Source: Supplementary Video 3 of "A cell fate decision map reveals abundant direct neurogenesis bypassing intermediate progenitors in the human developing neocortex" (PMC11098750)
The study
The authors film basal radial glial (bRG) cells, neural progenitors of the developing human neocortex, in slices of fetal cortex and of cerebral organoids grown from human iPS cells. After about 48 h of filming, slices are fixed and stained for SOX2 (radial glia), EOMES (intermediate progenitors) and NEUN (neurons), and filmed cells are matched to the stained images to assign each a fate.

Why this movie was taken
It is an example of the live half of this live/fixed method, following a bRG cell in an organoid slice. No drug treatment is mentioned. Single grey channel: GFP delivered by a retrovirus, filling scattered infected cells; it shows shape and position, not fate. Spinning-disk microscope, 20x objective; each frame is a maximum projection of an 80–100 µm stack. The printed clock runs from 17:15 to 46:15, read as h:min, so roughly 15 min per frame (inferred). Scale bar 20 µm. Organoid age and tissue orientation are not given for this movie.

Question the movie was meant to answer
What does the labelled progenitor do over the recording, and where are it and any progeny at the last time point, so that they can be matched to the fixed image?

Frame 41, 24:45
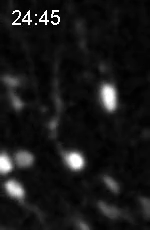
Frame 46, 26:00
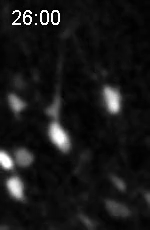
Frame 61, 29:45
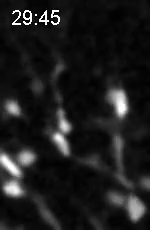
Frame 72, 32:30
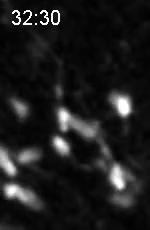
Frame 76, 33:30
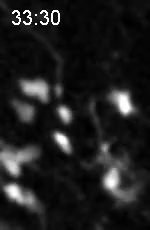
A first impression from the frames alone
The 'inherited' fibre may keep only its proximal part and regrow its distal part on a new route. Seen: before division the fibre runs almost straight away from the soma for tens of µm, reaching the field edge at 21:45 and still long at 26:00. It is undetectable at 26:15. From about 28:15 to 30:45 the clearly visible part is only roughly 35-45 µm long, thickened, and ends in a bent tip. By 31:45-33:30 a thin distal stretch is visible again, but it now runs obliquely at a clear kink, close to the direction of faint oblique fibres already present at 25:30-28:15. Known: radial glial fibres can thin strongly in mitosis and persist. Inference: either the distal fibre thinned and was later displaced, or it was lost and the daughter regrew it along other fibres. The notes treat fibre retention as continuous, and this detail weakens that for the distal part. If true, inheritance of a fibre would not mean inheritance of its distal (possibly basal) contact.

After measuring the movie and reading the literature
Dividing cell's fibre fades, later changes course
In one filmed human brain progenitor, a long fibre became undetectable for about an hour at division, and about three hours later the fibre seen above one daughter ran along a slanted path; another cell's process crosses the same spot, so the film cannot show whether the far end was kept and moved, or lost and regrown.

The deciding tests could not be run: no raw z-stacks, no membrane label, no marked fibre. This is one division in one maximum-projected movie.

A basal radial glial cell carries one long thin fibre, and one daughter is said to inherit it at division. The first reader proposed that only the near part is inherited and the far part regrows along a new route.

Seen: before division a near-vertical fibre (ridge score 3.9-5.3 at f36-42; null 95% 3.6). Its far stretch is already below that limit at f43-45, and the near part is undetectable at f47-50 as the cell rounds and divides. Signal then returns outward from the daughter, f51-53, as either re-filling or regrowth would give. At f53-61 a near-vertical signal lies beyond the bent tip, near the old course (4.0-6.9). The oblique course is detectable from f61 (29:45), about 3 h after cytokinesis, and lasts to the end. The reader's outline therefore holds, but the change is not across mitosis, and the visible line did not always end at the bent tip.

The main confound is another cell's process, which meets the fibre near (65,30) px at f45-46 and lies on the same vertical line at f53-58. It may explain part of the 'long' fibre at 26:00 and the vertical signal after division. Neighbours shift left by 7-15 px, less than the fibre's 18-20 px, while the right soma moves the other way: local deformation, but not a match. The oblique line brightens first near the kink, in noisy data, so tip growth is not excluded.

Loss with rerouting appears in 0 of 2 usable movies of 5 opened. In Video 11 the distal stretch is visible through rounding, keeps its course after division and drifts about 20 px over 14 h. Video 2 is a weaker case, as the cell moves onto its own path and the film soon ends.

Best reading (inference, about 55%): mitotic thinning and re-filling, then an interphase course change, blurred by the crossing process. Thinning and re-thickening is published for human radial glia, and regrowth at a distinct position for neuroepithelial cells (PMC5290330). The source passages and figures opened (Figs 1, 2, 5, Extended Data Fig. 6) do not treat the distal part; Extended Data Fig. 2 was not opened. Distal loss and regrowth stays possible (about 15%), with cause and mechanism untested.

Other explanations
1. Crossing-process illusion (about 25%). Another cell's process touches the fibre near (65,30) at f45-46, lies on the vertical line at f53-58 and loses its lower end by about f57; the oblique line may also be a foreign fibre. Against: the oblique line meets the daughter's kink and stays for more than 60 frames.
2. True distal loss and regrowth on a new route (about 17%). For: undetectable for about an hour; outward recovery from the soma; thick, bent tip; new kinked course; near bins of the oblique line rise first. Against: near-vertical signal returns first, if it is this fibre; 3 h delay; 0 of 2 usable movies repeat it. Non-detection is weak evidence, because thinned fibres fall below detection.
3. Forked process (about 3%). A second line near -12 deg exceeds the null only at f69 (4.2; 2.7-3.6 at f67-68, 3.4 at f70).
Rejected: clock halo, splice, general dimming, rigid drift.

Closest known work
PMC5290330 (opened at keyword passages): human neuroepithelial cells retract the basal process at mitosis and regrow it, often at a position distinct from the original; radial glia keep theirs, thinned until nearly undetectable except for varicosities, then thickened again in one daughter, also in older organoids. Same: fade and return, possible new position. Different: retraction with regrowth is there a neuroepithelial trait of both daughters, filmed every 4-6 min with 3D checks; here one bRG daughter's visible distal course changes about 3 h after division. Left as new: only that late course change in one inherited fibre, cause unknown. PMC11098750 (source, opened): regrowth described only in non-inheriting daughters. PMC7467727 and PMC6710321: search results only, not opened.

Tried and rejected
Single-row contrast at rows 36 and 48 lacked power (control 95% 21-22), replaced by a flank-subtracted line template with a null; that null comes from f60-82 on the right side of the field only. Rigid drift rejected. Clock halo rejected. Smooth rotation of one line: polar kymograph looks step-like at large radius but does not settle it. Tip growth: no clear moving front, but bins are too noisy and frames too sparse to exclude it; my earlier statement that the oblique line appeared at all radii together is withdrawn. Outward recovery from the soma was earlier counted for re-filling and is now neutral.

